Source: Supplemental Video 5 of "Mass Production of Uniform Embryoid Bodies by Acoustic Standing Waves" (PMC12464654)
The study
The authors load a suspension of single human induced pluripotent stem cells (hiPSC line NP0040-8) into a plastic (PMMA) chamber with one piezoelectric ceramic glued to each of its four walls, drive the ceramics at about 1 or 2 MHz to set up ultrasound standing waves, and test whether this can be used to make embryoid bodies.

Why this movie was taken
The caption gives only the number; from the frames it appears to be the live imaging of cells in the chamber when ultrasound is applied. Single panel, greyscale, no fluorescent marker. For such imaging the device sat in an incubator under a camera with a telecentric lens, without cooling; cells were in E8 medium (6 million in 3 mL or 10 million in 4 mL, depending on the device). The paper describes images before ultrasound and up to 60 s after switching it on. Not stated for this file: frequency, device, region of the chamber, moment of switching on, frame interval and scale.

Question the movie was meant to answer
Does the distribution of suspended cells change under ultrasound, and if so how, how fast and how evenly across the field?

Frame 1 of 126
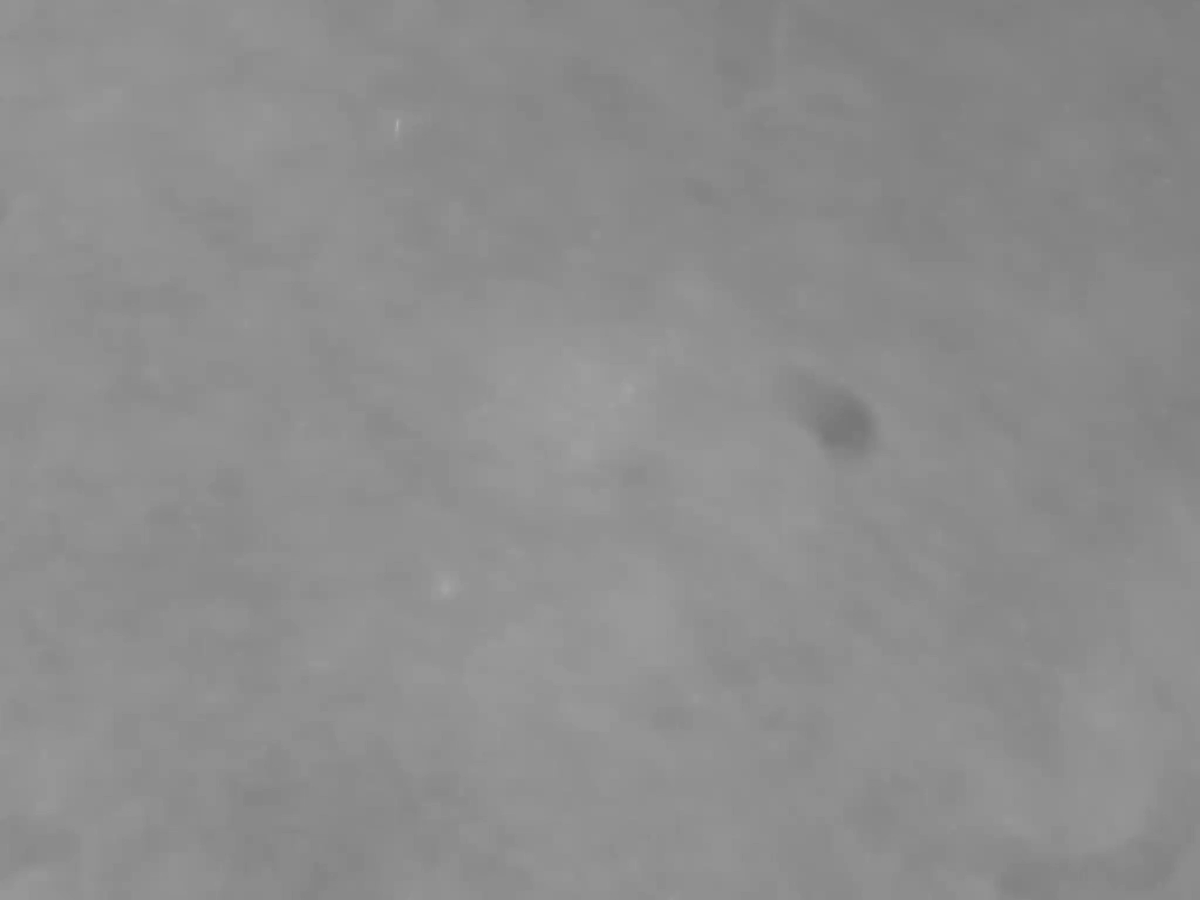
The chamber holds human induced pluripotent stem cells that have been separated into single cells and suspended in E8 medium. These cells normally live as tight epithelial-like colonies held together by E-cadherin. Once dissociated they round up, drift and slowly sink, and they can rebuild junctions only where they touch. At about 2 to 2.5 million cells per mL, neighbours would average roughly 75 to 80 µm apart if evenly mixed, several cell diameters, so contacts depend on chance collisions or settling. The experiment tests whether sound can supply that contact. Cells are usually slightly denser and stiffer than medium, so a standing wave should push them toward pressure nodes, about 0.75 mm apart at 1 MHz or 0.37 mm at 2 MHz. Crossed waves could gather them into a grid. This first move would be physical; adhesion and compaction into embryoid bodies would take hours.

For now the suspension looks dispersed: the field is nearly uniform, with faint, irregular cloudiness and no repeating bands or clusters. That cloudiness probably reflects uneven mixing or slow flow, since single cells are not resolved. The one dark, blurred body is probably a shadow or mark in the light path rather than a clump of cells, because another recording from this study shows the same shape in the same place. The pattern suggests ultrasound is off or has not yet acted, but one frame cannot tell.

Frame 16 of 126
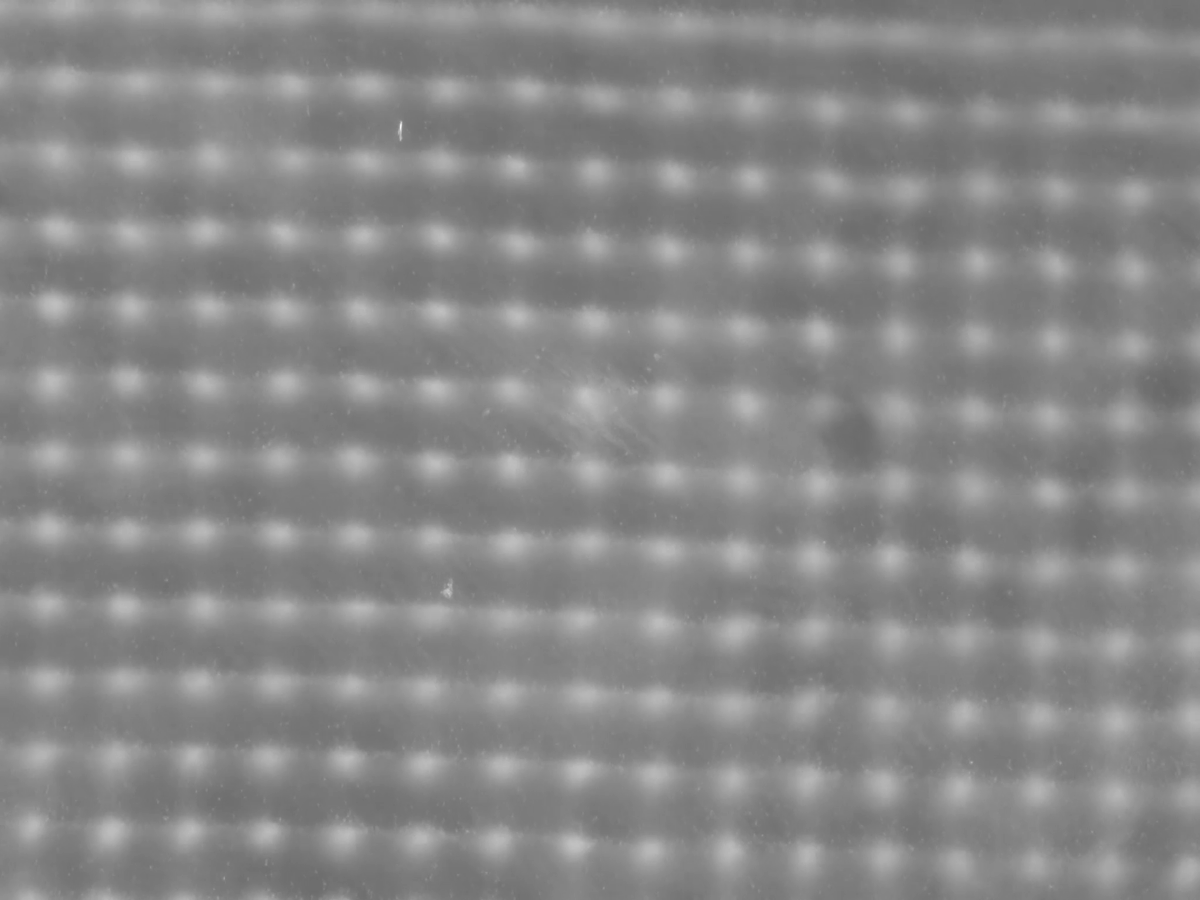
The ultrasound has almost certainly come on, and the suspended stem cells are being driven into a two-dimensional lattice of traps. Before that the suspension drifts sideways as one mixed body, and this flow dies away by frames 8 to 9, probably as stirring from loading subsides. Faint crossed bands appear across the whole field in frame 10, and distinct spots stand at their crossings by frame 12, with slower sharpening since. The gaps darken as the spots brighten, so light-scattering cells are leaving the gaps for the nodes. Each cell need travel at most about a quarter wavelength per axis, and this passive transport requires no cell response.

Spacing agrees within about 4% along the two axes, suggesting matched frequencies, but bridges of cells persist along rows more than columns. Trapping along the rows is probably weaker, especially near one edge, where cells form almost continuous lines. The spots are diffuse clouds, so crowding is visible but adhesion is not.

The dark body hardly moves while the cells flow past and redistribute, so it is not a suspended clump.

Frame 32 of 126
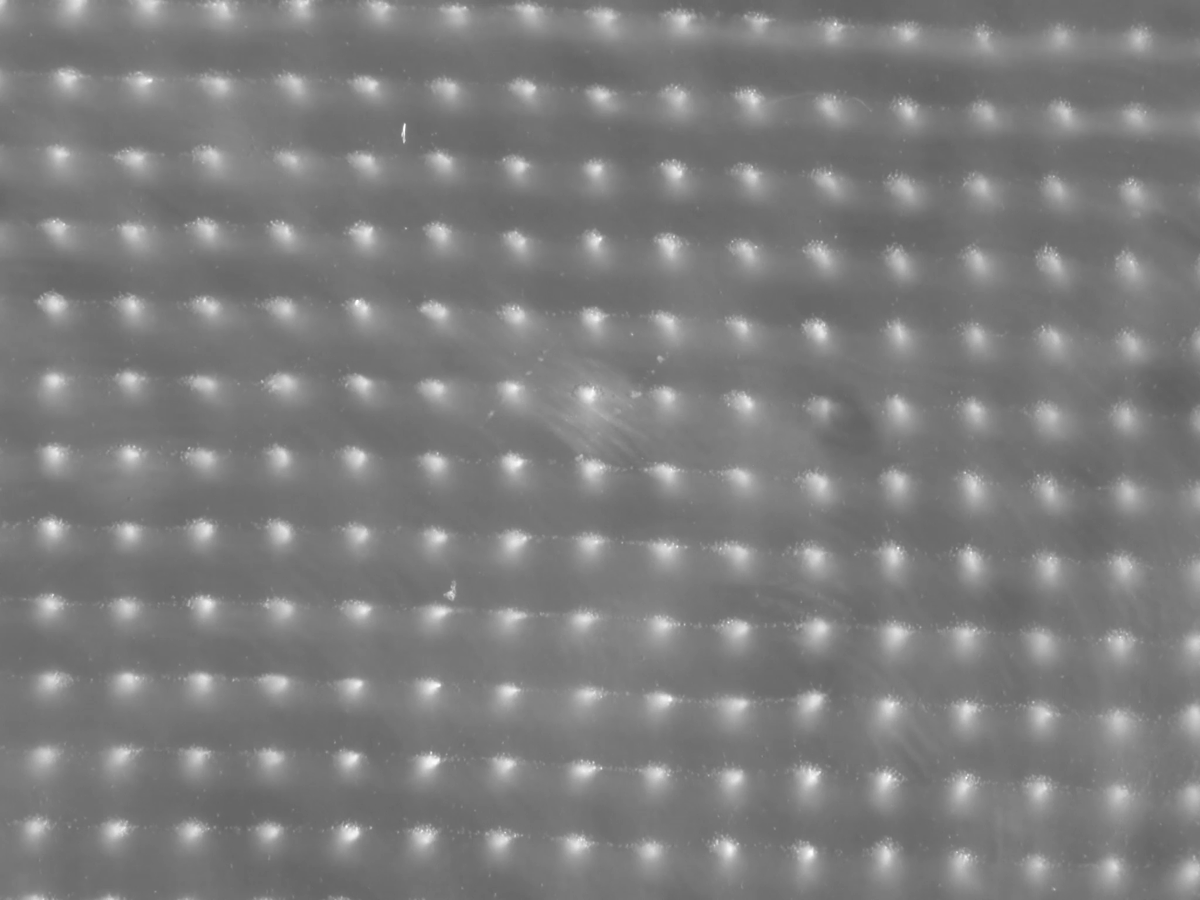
The cells are packing more tightly into traps that are already set. The node positions and spacing hold and neighbouring clusters do not merge, while each broad cloud gradually shrinks to a brighter core and the bridges along the rows thin to fine dotted lines. Single grains in these lines slide away from the midpoint between two traps toward the nearer one, so the lines are stragglers still being collected. This fits slow final trapping: the radiation force is weak midway between nodes as well as near them, and attraction through sound scattered between nearby cells may help draw cells together.

Fine grains, single cells or small clumps, now stand out on the same side of nearly every cluster, beside a blurred glow. Each trap is probably a column of cells seen slightly obliquely, with the grains at the in-focus depth, perhaps where cells are settling on the floor. Their loose edges give no sign of compaction.

The edge row has broken into separate spots, so trapping there was slower rather than absent. The dark body stays where it was and keeps nearly the same relative darkness; it only looks fainter because the surrounding haze of suspended cells has thinned.

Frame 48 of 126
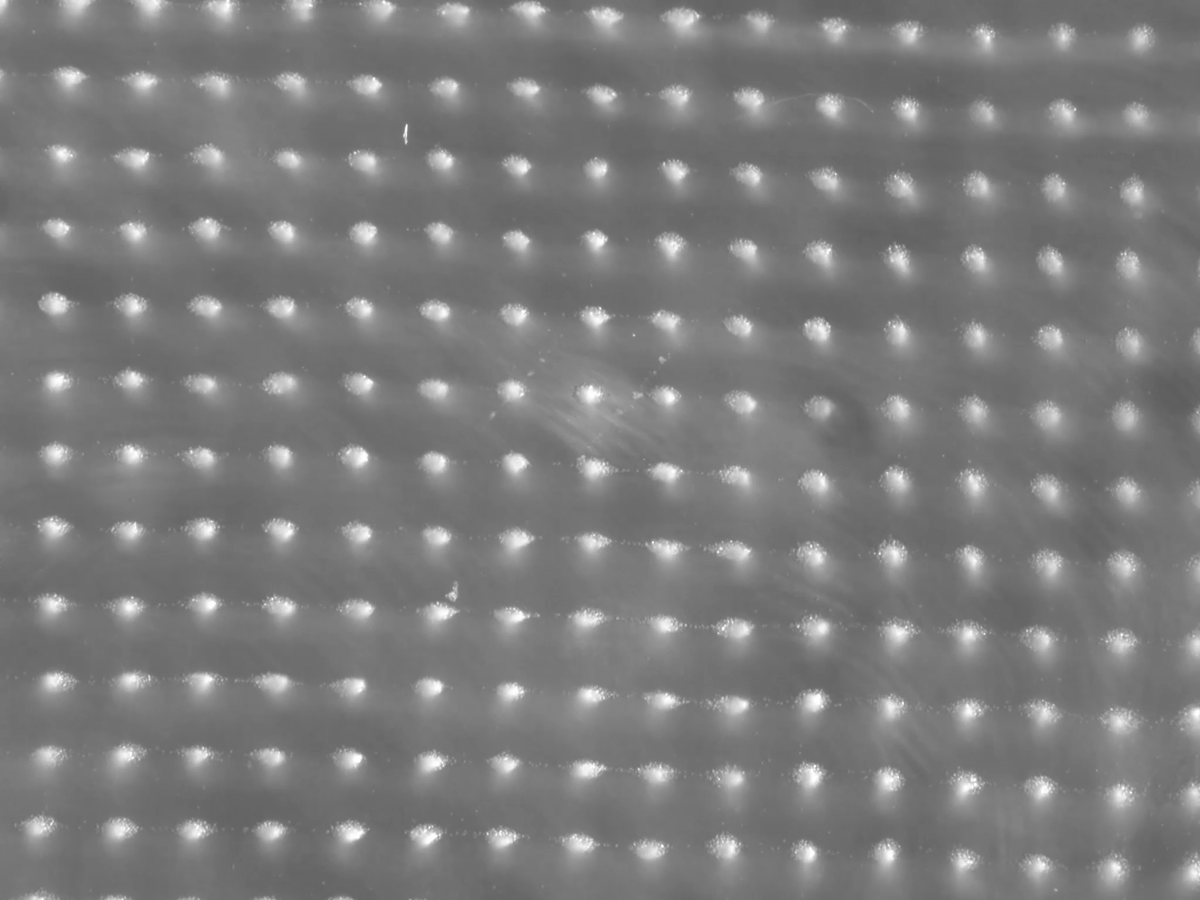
The trapped cells now seem to be sinking within their nodes and piling up into compact clusters. Through this interval the sharp, grainy cap of nearly every cluster steadily grows into a rounded or lens-shaped heap, and every measurable heap gains bright area, by about a third on average, while the blurred glow beside it draws in. This supports the column reading: most sideways sorting is done, and cells from out-of-focus depths are probably collecting at one level, either the floor or a levitation plane. Crowded cells generally sink faster together than singly, which would help empty the columns.

The lattice keeps its spacing, so the sound field still fixes where cells gather. Glow lingers longer in the columns farthest from the most advanced side, so settling is uneven, or the view is more oblique there. Along several rows the remaining single grains still slide toward the nearer heap, so weak sideways trapping continues at this level as well.

The heaps stay granular, with loose edges: contact is dense, but compaction is not evident.

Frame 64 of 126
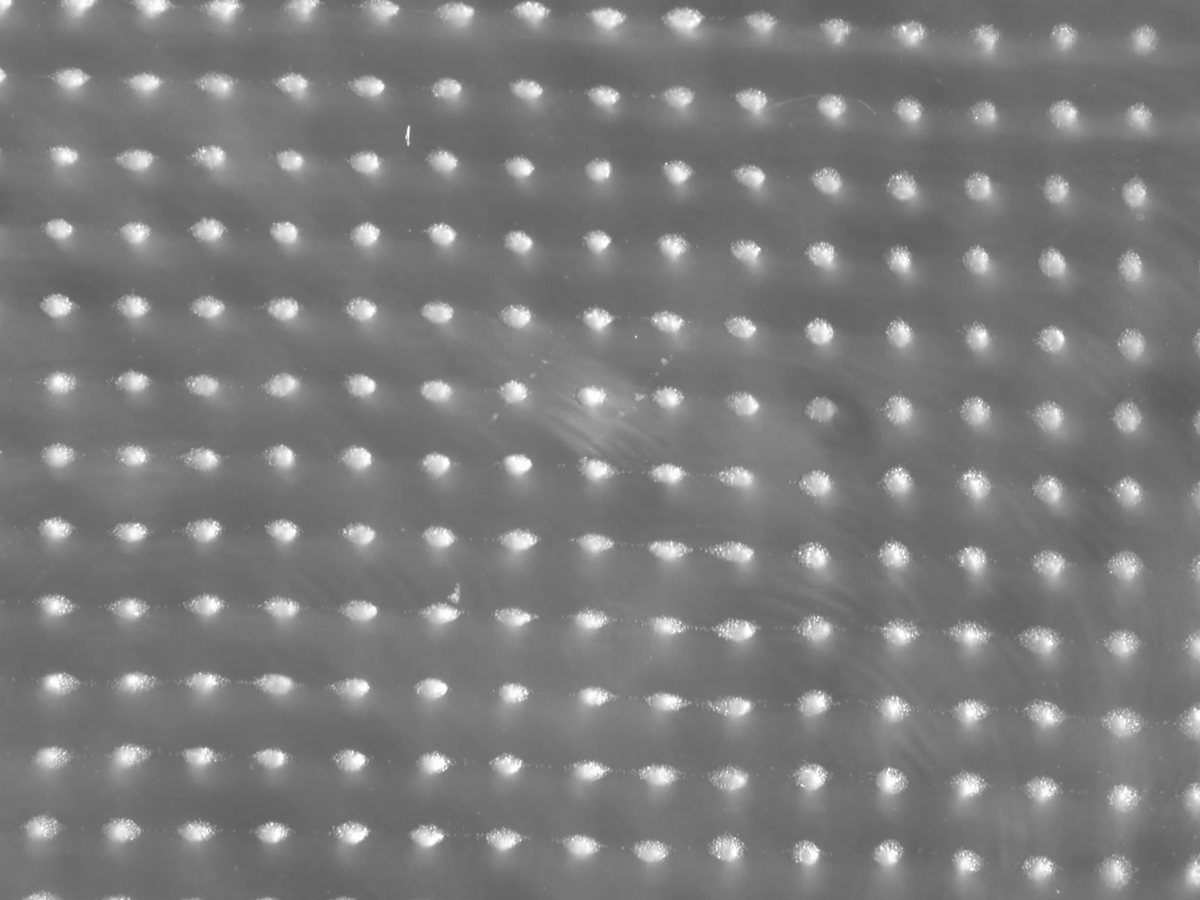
The columns are still emptying into the heaps, only somewhat more slowly than before. Nearly every heap is fuller and brighter, with bright area up by about a fifth, and the glow beside it is a little weaker in most. No new clusters appear and none merge, so growth comes mainly from each node's own column, helped by a few grains that creep in along the rows.

This matters for embryoid bodies because a trap's catchment sets its starting cell number. At the stated densities, each millimetre of liquid depth would supply roughly 300 cells per node at 2 MHz or 1,200 at 1 MHz. Another recording from this study, apparently through the same optics, has nodes twice as far apart, so this one is probably the 2 MHz case. Even spacing gives similar heaps, though not identical ones: their bright areas vary by about 11%.

Many heaps are lens-shaped along the rows, where sparse dotted bridges also persist, consistent with weaker confinement in that direction. Others are rounder, so trap shape varies across the field. A few heaps now look smoother, but dense packing and bright scattering could hide single cells; many edges remain granular, so compaction is still not shown.

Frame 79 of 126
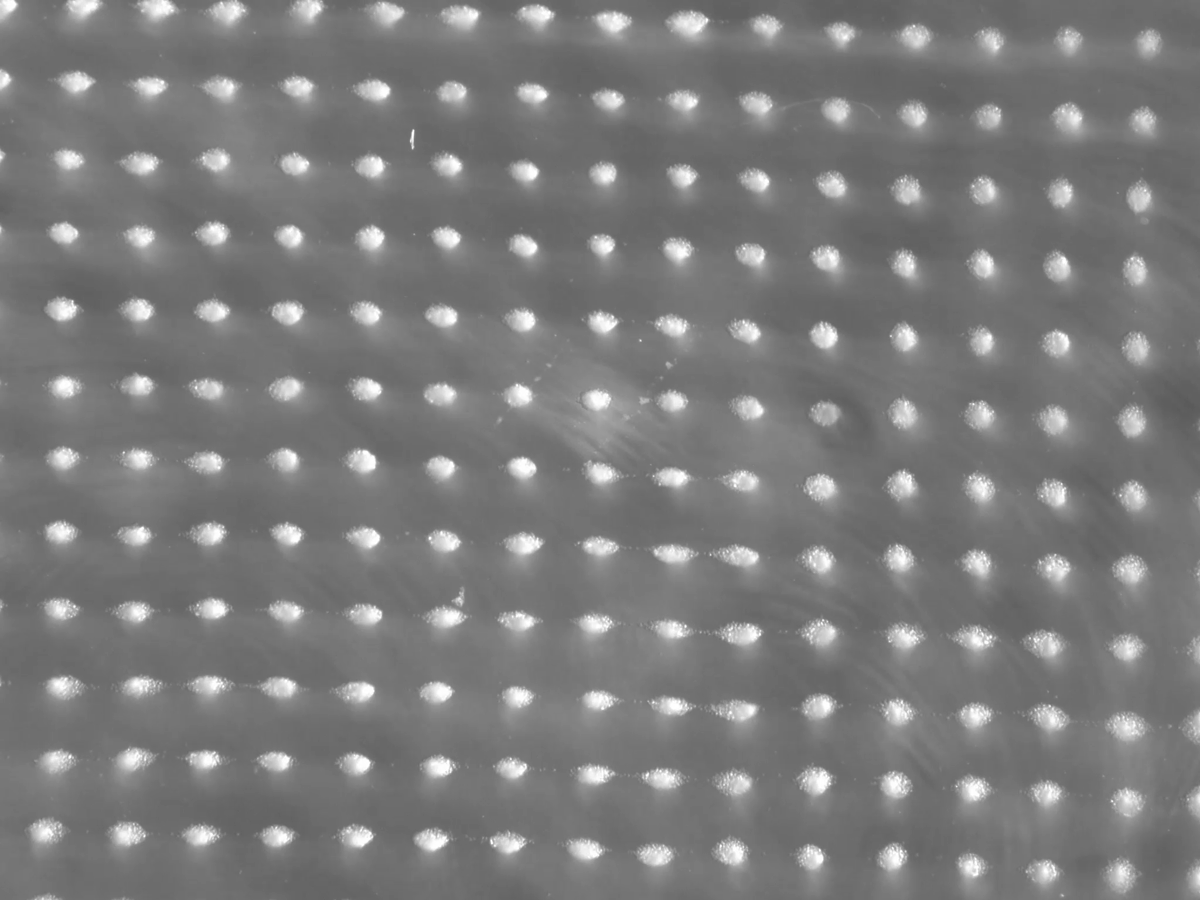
The clusters are still filling, but clearly more slowly: each trap gains roughly half as much bright area per frame as in the previous interval. Nearly all heaps grow, by about 9% in area, and the remaining glow beside most of them weakens slightly, so the columns still hold cells, most visibly on the side farthest from the most advanced columns. The lattice has not drifted relative to the chamber, since marks fixed to it share the small shift of the whole view.

The sparse dotted bridges are not static. Some grains creep from mid-gap toward the nearer heap, while others hardly move. The slow ones probably lie where the force along the row is weakest, or are held by friction on the floor.

The heap beside the dark patch looks smooth and dim while its neighbours remain granular. The overlying shadow or mark explains this better than compaction. In other work, mesenchymal stem cells trapped by sound took hours to contract from sheets into spheroids (PMC8052426), so for now sound is probably still holding these cells together.

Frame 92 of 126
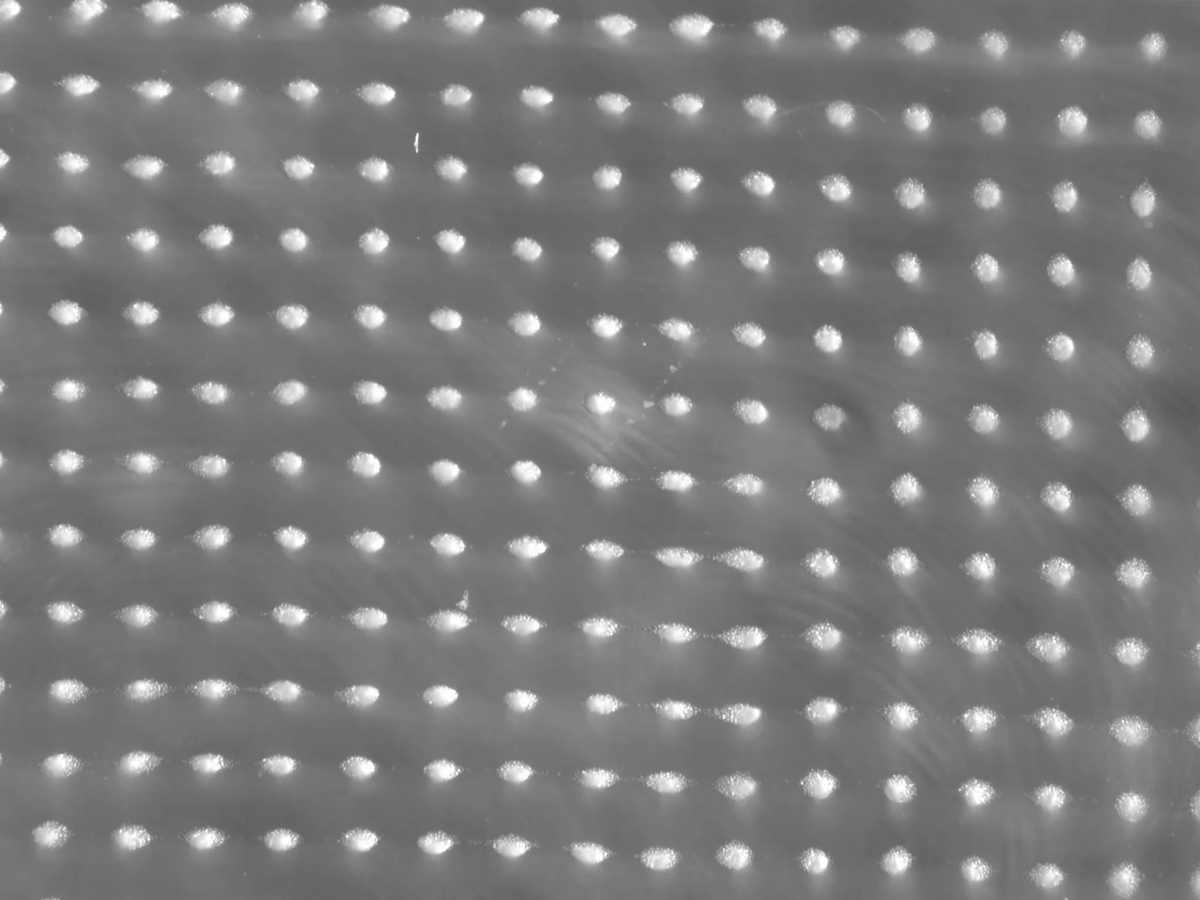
The clusters continue to fill, but slowly, so the stem cells are now held more than gathered. Most heaps are about 5% larger in bright area than at the previous note and the glow beside most of them is weaker, consistent with remaining cells settling out of the columns. No heap moves relative to its neighbours, merges or breaks up, and the slight displacement is shared by the whole view.

The lasting shapes are informative. Heaps in the lower central rows stay lens-shaped and pointed along the row, while others stay rounder. An aggregate with strong cadherin adhesion and cortical tension would tend to round up, so these outlines probably still record the local sound field and friction on the supporting surface, not tissue-like cohesion. A few sparse bridges also persist, although a stray grain in one gap has now reached the neighbouring heap, so slow sideways collection has not fully ended. Any streaming at that level appears too weak to sweep the remaining grains away. Whether the heaps would hold together without sound cannot be judged while their positions remain fixed like this.

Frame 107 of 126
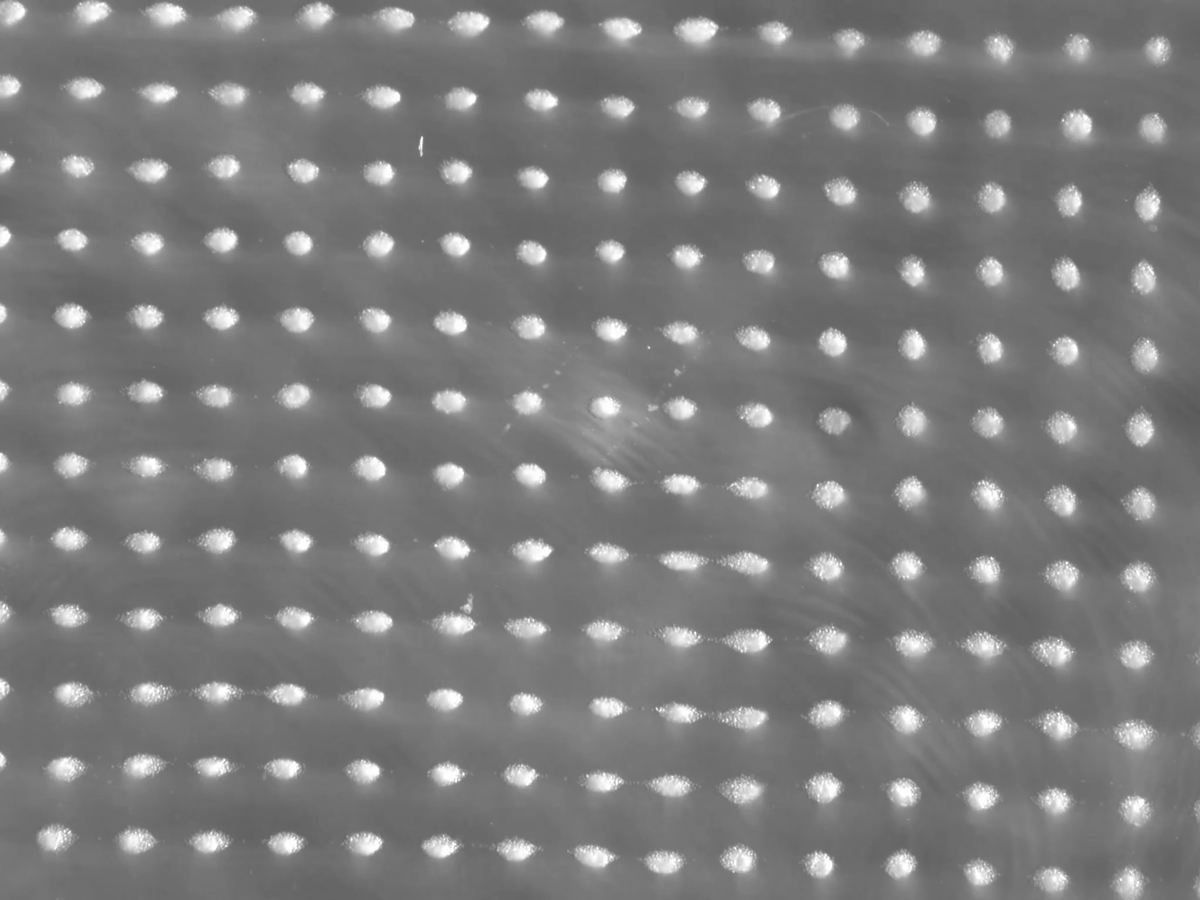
The stem cells are being held at the nodes while the heaps still gain a little material. Every heap keeps its place in the lattice and none rounds up; the small displacement is shared with marks fixed to the chamber. About nine in ten heaps nevertheless grow slightly, by some 4% in bright area, and the glow beside most of them keeps fading. The columns are therefore still delivering a trickle of cells. Few grains remain in the bridges and most now hardly move.

Two timescales are now separate: sideways sorting made a recognisable lattice within a few frames, whereas filling the heaps has taken tens of frames and is still tailing off, as expected if slower settling limits it.

Holding still matters biologically. In other work, dissociated pluripotent stem cells are prone to death driven by overactive myosin (PMC9687832), so sustained crowding could give them time to rebuild junctions. The heaps show no shared rounding or shrinkage here, and their grainy, often pointed edges persist, so confinement is demonstrated but cohesion is not.

